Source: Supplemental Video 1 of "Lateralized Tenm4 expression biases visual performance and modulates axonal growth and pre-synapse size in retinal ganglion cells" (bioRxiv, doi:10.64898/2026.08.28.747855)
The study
The authors compare wild-type and tenm4 knock-out zebrafish larvae to test what Tenm4 does in retinal ganglion cells (RGCs), whose axons connect the eye to the optic tectum. They examine axon arbors, presynaptic sites, visual responses and behaviour.

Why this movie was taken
It is one of two videos cited for live confocal imaging of sparsely labelled RGC axons in the tectum. Embryos were injected with ath5:Gal4 and UAS:Syn-GFPcaax;UAS:DsRedx plasmids. DsRedx marks the axon arbor (apparently magenta here); synaptophysin-GFP marks presynaptic puncta (apparently the cyan-white spots). Larvae were mounted dorsally and imaged from about 3 to 3.5 days post fertilization, every 10 min for 10 h. The file has 80 frames, more than that schedule gives, so the time per frame is uncertain. The caption does not say whether this larva is wild-type or mutant. One panel; no clock or scale bar is visible in the frames supplied.

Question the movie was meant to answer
How do the branches and presynaptic puncta of a single RGC axon behave over time in the tectum?

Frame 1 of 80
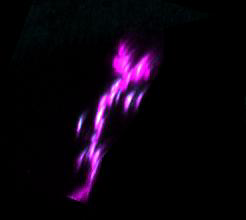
A retinal ganglion cell in the eye has sent its axon to the optic tectum, where it is building the arbor that will pass visual signals to tectal neurons. DsRedx fills the axon, while synaptophysin-GFP rides on synaptic vesicle membranes and gathers where vesicles cluster, so its puncta mark probable presynaptic sites, not proven working synapses. In other zebrafish and frog studies, such arbors grow by trial and error: actin-driven filopodia extend and mostly retract, and branches carrying stable presynaptic sites tend to persist. The recording tests how this balance plays out in one axon, with Tenm4, an adhesion protein, as a candidate influence; this larva's genotype is not given.

At about 3 days, the axon already has a continuous main shaft that ends in two bushy lobes, probably the densest part of the arbor. The other end is cut off at the edge of the imaged volume and is probably where the axon enters. Synaptophysin-GFP is concentrated at several places along the shaft, so vesicle clusters have formed while the arbor is still young. Other puncta lie apart from it, probably on side branches too thin to resolve. All puncta are stretched in the same direction, consistent with axial blur in a tilted volume, so their length does not measure synapse size.

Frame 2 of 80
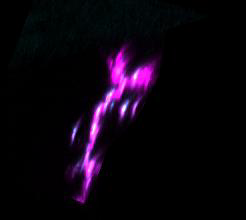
The axon keeps its basic layout over this interval, while its fine terminal branches probably rearrange. The shaft and nearly all the puncta move together by about the same amount and direction. That means the larva or tectum drifted, and the axon did not grow or retract along its length. The shorter foot at the cut end fits the same drift, which carries that stretch out of the imaged volume.

Relative to the shaft, the synaptophysin-GFP clusters hold their places, including the row beside the shaft and the lone one on the opposite side. Vesicles therefore seem to stay anchored at these sites, probably by presynaptic scaffolds, although one interval cannot show lasting stability.

The DsRedx-filled lobes change more. One narrows and shows a small side projection, and the other now spreads farther beyond its bright punctum. Filopodia may be extending there, but drift could also have brought existing branches into view.

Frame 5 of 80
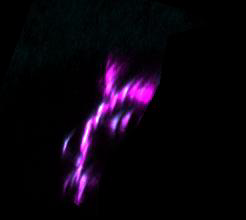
The axon keeps its shaft and most of its vesicle clusters while its distal branches keep changing shape, as expected if the scaffold is more stable than the exploratory tips. Drift continues to carry the whole arbor along. The lobe that had shown a side projection loses it and narrows, then regains a frayed end. The other lobe changes from a compact mass to several streaks. Filopodia are probably turning over there, but the second lobe meets the oblique edge of the imaged volume, so its true reach cannot be judged.

Synaptophysin-GFP persists in the lone off-shaft cluster and in the neighbouring pair, although the pair varies in brightness and DsRedx content. By contrast, the small punctum close to the upper shaft fades stepwise and can no longer be resolved. Its vesicles may have dispersed or moved into the axon, as happens at immature sites in other studies, or a slight tilt may have merged it with the shaft signal.

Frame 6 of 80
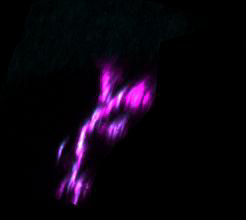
The arbor again keeps its scaffold while the side branch sites and terminal branches look different, although movement of the larva during the z-stack may explain part of this. The shaft and the lone off-shaft synaptophysin-GFP cluster shift together, so the cluster holds its place on the arbor.

The neighbouring pair, two separate spots before, is now one streaky patch of mixed synaptophysin-GFP and DsRedx at about the same distance from the shaft. Its vesicles may have spread along a short branch, but fine striping suggests movement between optical sections, so this is not evidence that two presynaptic sites fused. Faint DsRedx now lies between the patch and the shaft, perhaps part of the thin side branch that carries these sites.

Synaptophysin-GFP also looks weaker in the upper shaft cluster, either through vesicle exchange or a focus change. The terminal lobe at the volume edge regroups into a broad mass and a smaller one, which fits branch rearrangement but shows no clear net growth.

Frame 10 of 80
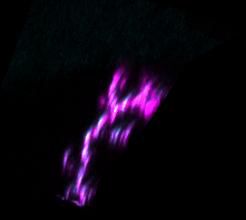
The side branch keeps two separate vesicle clusters. The patch of the previous note splits again into two synaptophysin-GFP spots, clearly apart by frame 9 and still distinguishable now, so it was probably blurred by movement rather than formed by vesicles spreading along the branch. The outer spot now contains relatively more DsRedx, perhaps because more axon cytoplasm lies in focus there.

The lone off-shaft cluster also persists. Faint DsRedx appears between it and the shaft in frame 9 and is weaker now, perhaps a glimpse of the thin branch that carries it, or a short-lived filopodium.

The terminal branches remain the changeable part. One lobe divides into two strands, bends, then becomes a narrow process with a small companion, while a faint projection at its base comes and goes. Filopodial turnover fits this, but focus changes could contribute. The other lobe seems to reach farther, yet the edge of the imaged volume has moved outward too, so growth is not shown.

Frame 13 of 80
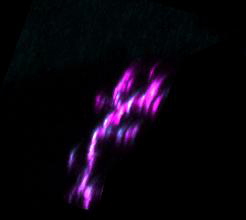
The axon probably extends a side process near its fork while its established vesicle clusters stay in place. In the previous note I described the faint projection there as coming and going, but DsRedx now remains at this site throughout, and its tip lies almost twice as far from the fork as before. In frame 12 a DsRedx bridge links it to the fork, and now weak synaptophysin-GFP lies in the gap. Vesicle material may be entering a young branch, although tilt of the arbor could also widen the gap.

Along the side branch, the inner synaptophysin-GFP cluster persists, while the outer one swings from GFP-rich to faint to DsRedx-rich, too erratic to read as loss. A GFP spot now stands out again between the shaft and the inner cluster, at the place where the small punctum near the upper shaft faded by frame 5. That site has probably regained vesicles or come back into focus, so its earlier loss was not final. The lone cluster persists too.

The lobe at the volume edge resolves into separate strands, with a thin detached DsRedx streak beyond, possibly a filopodium.

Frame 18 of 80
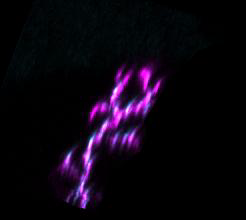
The axon probably adds to one distal branch while another regresses, with its established vesicle clusters still in place. The detached DsRedx streak at the volume edge persists, brightens from frame 15 to 17 and ends in a bulb that tapers toward the lobe. It may be a short-lived filopodium consolidating into a thicker branch with a growth-cone-like tip. The neighbouring mass nearer the shaft swells and shrinks, then is largely gone now, which fits retraction but could be loss of focus.

The other lobe splits into a narrow fork, with synaptophysin-GFP stronger along its stem in the last two frames, perhaps vesicles accumulating there. The side process at the axon's fork now looks bent and nearly continuous with the arbor, supporting a real branch; it shows no lasting GFP, so vesicle entry remains unproven.

The side-branch clusters persist, but their even striping prevents counting sites. The spot near the shaft dims but can still be made out, which favours a weak standing site over a passing vesicle packet. The lone cluster stays, with more DsRedx around it, perhaps from its supporting branch.

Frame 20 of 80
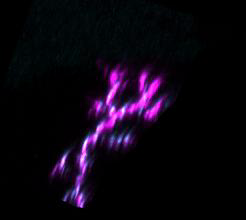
The axon keeps its vesicle-bearing scaffold while its distal branches reshape, though part of the apparent new growth is probably existing arbor coming into view. At the volume edge, the bulb-tipped process now joins a thicker branch in a Y, supporting its reading as a real branch. A DsRedx mass appears beside it in frame 19 and stays, but drift has brought more tissue into the volume here, so the branch loss suggested in the last note may have been a framing or focus effect.

The other lobe broadens, then narrows to a bulbous tip with a faint side strand. Its stem loses relative synaptophysin-GFP, weakening the idea of steady vesicle accumulation.

The side process at the fork dims at its tip, perhaps retracting, while weak GFP reappears near its base in both new frames, making vesicle entry more plausible. The side-branch clusters persist, and faint GFP still marks the spot between them and the shaft, though striping prevents counting sites. The lone cluster brightens in both markers, which fits better focus as well as vesicle gain.

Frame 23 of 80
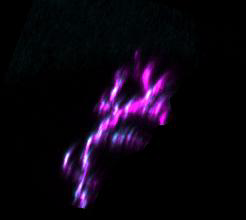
The axon is probably withdrawing one terminal tip while probing with others, and its vesicle-bearing scaffold holds. The lobe that ended in a bulb loses DsRedx there stepwise, along with its side strand. Its synaptophysin-GFP-rich stem remains, which fits a branch pruned back toward a stretch that holds vesicles, although tilt could also dim the tip.

Both arms of the Y persist. A DsRedx knob appears beside one arm in frame 22, then a thin process reaches well beyond it in frame 23, probably a filopodium, but its origin is unresolved. GFP brightens at the Y's junction in the last frame only.

Faint DsRedx with little GFP now extends past the side-branch clusters, perhaps a tip growing ahead of its vesicles. The nearby volume edge has shifted, so it may only have been uncovered. The process at the axon's fork keeps its DsRedx, which weakens the retraction I suggested. The lone cluster stays, with less DsRedx trailing from it.

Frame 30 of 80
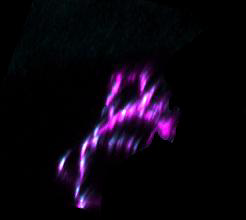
The axon probably prunes its small side process at the fork while a vesicle cluster settles at the branch point of the Y. The side process peaks as a DsRedx knob in frame 24, then fades over several frames to a faint, GFP-tinged remnant against the arbor. This fits retraction that leaves some vesicle material at the base, although tilt could hide it.

The synaptophysin-GFP that brightened at the Y's junction in frame 23 now stays bright in every frame, at a constant distance from the lone cluster. That is expected of vesicles held at a presynaptic site. The lone cluster also holds and has become richer in GFP relative to DsRedx than at the start.

The terminal tip I thought was withdrawing refills with DsRedx in frame 25, dims again in frames 27 and 28, and is bright once more now, so neither withdrawal nor steady regrowth is shown. The thin process beyond the Y is gone by frame 24, as expected of a filopodium. The large DsRedx bulb beyond the Y appears as the volume edge moves outward, so it may be uncovered arbor.

GFP appears at the side branch's outer end in frames 29 and 30, where DsRedx dominated before. Vesicles may be following the tip, but striping limits this.

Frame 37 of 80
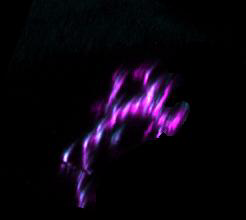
The proximal axon begins to lose its vesicle clusters while clusters farther along stay bright. Synaptophysin-GFP in the shaft, strong through frame 30, has fallen by more than half by now, and the separate spots along it weaken. DsRedx there dims too, so the shaft may also be thinning or leaving focus, but its course does not change. The lone cluster and the cluster at the Y's junction show no such fall, which argues against bleaching as the whole cause. Vesicles may be leaving the entering axon as the arbor matures.

The side branch carries a row of GFP and DsRedx streaks at frame 30, then shortens from its outer end until one GFP-rich cluster remains nearest the shaft. This could be retraction to a more stable presynaptic site, but striping and the nearby volume edge leave focus loss equally possible.

Beside the Y, a diffuse DsRedx mass resolves by frame 32 into a narrow process that persists, perhaps a consolidating branch. The other lobe loses DsRedx relative to GFP and its tip frays. A faint DsRedx patch appears beside the fork, perhaps renewed probing. The jagged line joining the lone cluster to the shaft reflects movement during the scan, not a branch.

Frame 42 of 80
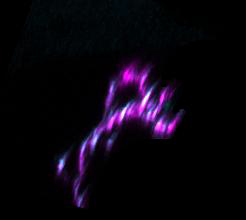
The axon probably shifts one terminal tip into the gap between its lobes, while its proximal shaft goes on losing synaptophysin-GFP. The shaft now carries about a third of the GFP it had at frame 30. The lone cluster and the cluster at the Y's junction stay bright, so vesicle material is lost from the entering axon rather than from the whole arbor. DsRedx in the shaft also dims, so thinning or a depth change could contribute.

The small DsRedx spot between the lobes stays faint until frame 39, then swells abruptly in frame 40 into a knob that remains. Over the same frames, the neighbouring lobe loses its DsRedx-rich end and keeps a thin stem with GFP. Its tip may have bent over, or a new growth-cone-like swelling may have formed as it withdrew; refocusing could also contribute. The knob carries little GFP, as expected if cytoplasm fills a tip before vesicles gather.

The faint patch beside the fork disappears by frame 39, consistent with brief probing. The process beside the Y frays and loses its clear outline, weakening the consolidation I suggested. The inner side-branch cluster persists but dims, and faint outer streaks return in frame 40.

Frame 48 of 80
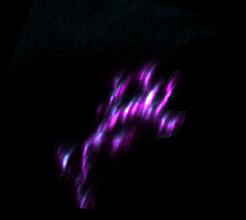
The axon probably withdraws the knob between its lobes while rebuilding the neighbouring tip. The knob dims stepwise from frame 44 and is almost gone by frame 48. Over the same frames the adjacent GFP-bearing stem frays, then gains a DsRedx-rich strand. The stem seems to be the lasting support and the swelling a temporary product of its tip, though tilt could contribute.

The process beside the Y regains a narrow, straight form from frame 45 and keeps it, so my consolidation reading recovers some support. The mass at the volume edge loses DsRedx relative to synaptophysin-GFP, perhaps thinning, but it lies where the volume is cut.

The proximal shaft stays poor in GFP, with no refilling, while the cluster at the Y's junction and the lone cluster remain bright. The side branch brightens again, and DsRedx streaks reach beyond its inner cluster in frames 47 and 48, so it is either regrowing or was never retracted. The faint patch beside the fork returns, suggesting repeated probing there. The lone cluster has new faint DsRedx on its outer side.

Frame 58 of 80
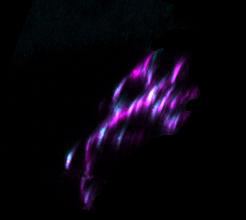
The axon probably extends a new distal tip while synaptophysin-GFP gathers at the base of one fork arm and the proximal shaft stays depleted. GFP at the fork's base rises from frame 54, and the cluster at the Y's junction stays bright. The shaft carries mainly dim DsRedx, with one weak GFP spot left near the cut end. Vesicle material thus lies increasingly in the arbor rather than in the entering axon.

The straight process beside the Y frays around frame 50. A diffuse DsRedx haze beyond it then condenses by frame 55 into a bright swelling that persists, now slimmer. Cytoplasm may be filling a growth-cone-like tip ahead of vesicles, since it carries little GFP, but its connection to that process is unclear. A second DsRedx mass lower on that side appears in frame 51 and breaks into weaker streaks by now, a shorter-lived change.

The DsRedx knob between the lobes returns in frame 52 and then varies, so its earlier withdrawal was not final. The neighbouring stem becomes GFP-rich and now almost meets the knob, perhaps as one arching branch or merely by overlap.

The side branch again loses its outer DsRedx by frame 50, and only faint streaks return, while its inner cluster persists. The lone cluster stays bright while DsRedx around it fades.

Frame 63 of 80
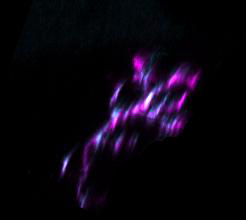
The axon is probably adding DsRedx-filled tips at its distal end, while its distal vesicle clusters stay in place and its proximal shaft fades further. The swelling beyond the Y persists, and a second one appears beside it in frame 60. By frame 62 the first has broadened and a narrow process below brightens; all three remain, carrying little synaptophysin-GFP. A strand carrying both markers joins the GFP-rich Y junction to the swelling from about frame 61, so the swelling probably belongs to this axon's own branch. Cytoplasm may again be reaching young tips before vesicles do, but the volume edge lies close by, so uncovered arbor could contribute.

Between the lobes, the knob flickers, then by frame 62 a bright DsRedx tip stands farther out, above the Y. A gap now separates it from the GFP-bearing stem, so their near-contact was probably overlap and not the arching branch I suggested.

The side branch shows outer DsRedx from frame 59, which resolves into thin streaks with some GFP. This favours repeated probing or refocusing over lasting retraction. The lone cluster holds, while the faint patch beside the fork vanishes again.

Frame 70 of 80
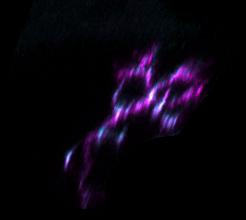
The axon probably redirects a distal tip sideways into an arch, while its proximal shaft loses its last clear vesicle cluster. The DsRedx-rich tip above the Y broadens in frame 64 and sends a side arm toward the GFP-bearing stem in frame 65. From frame 66 the two nearly join in an arch that persists. This revives the arching branch I dismissed in the last note, although two processes crossing at different depths would look the same. DsRedx fills the arch's top first; synaptophysin-GFP there is weak until it rises around frame 70, as expected if vesicles follow cytoplasm into a young process.

The GFP spot left in the lower shaft fades by frame 66, leaving a thin, dim DsRedx line. The lone cluster holds its place but is about a third dimmer, so even lasting sites vary.

The side branch loses its outer streaks by frame 67 and keeps one GFP-rich inner cluster. The lower mass at the volume edge likewise loses DsRedx while its GFP stays. Both fit withdrawal of exploratory tips to presynaptic sites, but the side branch has reappeared before and the volume edge is close.

The strand from the Y's junction to the outer swellings stays continuous, while the swellings spread and dim without clear net growth.

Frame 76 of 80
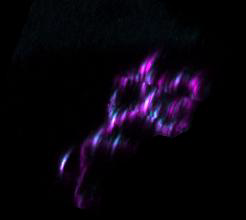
The axon probably keeps its new arch and supplies it with vesicles, while the straight process beside the Y shortens. The arch persists through the whole interval, though patchy by frame 76, which favours a sustained path between the GFP-bearing stem and the distal tip; crossing processes remain possible. Synaptophysin-GFP lines the arch's top already in frame 71, as its DsRedx dims, and streaks of both markers vary there afterward. Vesicles may have followed cytoplasm into a young process, but they have not settled into a lasting cluster. The DsRedx-rich tip above the arch splays, then narrows again without clear extension.

The straight process is sharp until frame 72, then loses its DsRedx-rich outer part, leaving mainly GFP near its base. This fits withdrawal to a vesicle-bearing stretch, although striping could have broken up its outline. DsRedx fills in beside the lower mass from frame 72 and stays; the volume edge shifts outward from frame 73, so part of this gain may be uncovered arbor.

Faint outer streaks return on the side branch, again arguing against lasting retraction. Its inner cluster, the lone cluster and the cluster at the Y's junction hold, while the proximal shaft stays thin, dim and nearly free of GFP.

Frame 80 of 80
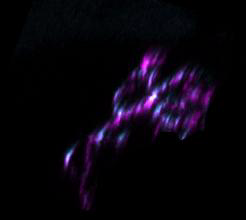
The axon ends the recording with bright vesicle clusters in its arbor, a proximal shaft nearly emptied of synaptophysin-GFP, and distal tips still remodelling. The arch does not last intact. Its outer corner brightens with DsRedx in frame 77, then loses most of it by frame 79, leaving a GFP-bearing stem and a thin, patchy link to the tip. So it gained no lasting cluster there. The tip above it narrows, then splays in the last frame, probably from continued probing.

From frame 78, a nearly continuous strand carrying GFP and DsRedx again runs from the bright GFP-rich junction to the outer branches. A similar strand was present before the gaps of the last few frames, so this is probably an existing branch coming back into focus. The outer DsRedx spreads as the volume edge moves outward, so net growth remains unproven.

The side branch again loses its outer streaks but keeps its inner cluster, and the lone and Y-junction clusters hold. Across the movie, these sites outlast the processes around them, consistent with anchored presynaptic sites stabilizing branches. The shaft's lost clusters show that not every early site lasts, and this one axon cannot show cause or Tenm4's role.

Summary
A retinal ganglion cell axon keeps a few vesicle-bearing sites, probes with thin branches and shifts its presynaptic label into the distal arbor. DsRedx shows its cytoplasm and synaptophysin-GFP its probable presynaptic sites. At about 3 days (frame 1) it has a main shaft, two compact terminal lobes and several GFP clusters. Through frame 30 the shaft clusters persist, a side process near the fork extends (frames 10–13) and fades (24–30), and a lasting GFP cluster settles at the distal Y junction (from frame 23). From frame 31 the proximal shaft loses GFP, to about a third by frame 42 and a tenth by frames 67–80, without changing course. Its share of the arbor's GFP falls from roughly a third to a few percent, while the distal arbor's rises from about a third to four-fifths. Later, distal tips swell and an apparent arch forms (66–78), then breaks up. The arbor ends looser and more spread out, but the moving volume edge makes net growth uncertain. At the stated 10 min per frame the recording lasts about 13 h; the companion movie's 60 frames fit 10 h at that rate.

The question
The movie answers this partly. Terminal branches change within a few frames, with tips appearing, swelling, fading and sometimes returning (20–30, 40–53, 58–80), while the shaft keeps its course. Presynaptic sites differ in fate. The lone off-shaft cluster lasts throughout, with varying brightness; the Y-junction cluster stays bright at a fixed position from frame 23; the inner side-branch cluster stays but dims. A small punctum near the upper shaft fades by frame 5 and reappears at the same place by frame 13. The proximal shaft clusters are lost, the last by about frame 66. Drift, striping, axial blur and the volume edge prevent reliable rates of branch or punctum turnover. One larva of unstated genotype cannot reveal Tenm4's role.

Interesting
1. The proximal shaft loses GFP (31–66) while the distal arbor gains it. The shaft's DsRedx also dims to about a quarter, so it may thin or move deeper. Even so, its GFP relative to DsRedx roughly halves while the distal ratio about doubles, which neither bleaching nor depth alone explains well. The axon may be moving presynaptic material into its arbor; confidence is moderate. Photoconvertible synaptophysin could show whether vesicles move or are degraded, and an active-zone marker whether sites dismantle.

2. The side branch loses and regains its outer part beyond one persistent cluster (35–80). That site may anchor repeated regrowth. Confidence is low to moderate, because refocusing could mimic this. Drift-corrected imaging with a membrane marker would test it, as would ablating the cluster.

3. Young distal tips often contain DsRedx with little GFP. In the arch, DsRedx peaks around frames 67–68 and GFP around 70–71. Tips rich in DsRedx and poor in GFP also lead branches in the companion recording. Cytoplasm may fill branches before vesicles arrive. Confidence is low to moderate, because the arch could be crossing processes and GFP may be too dim to detect. Faster, higher-resolution imaging of vesicle packets and an active-zone marker would establish the order.

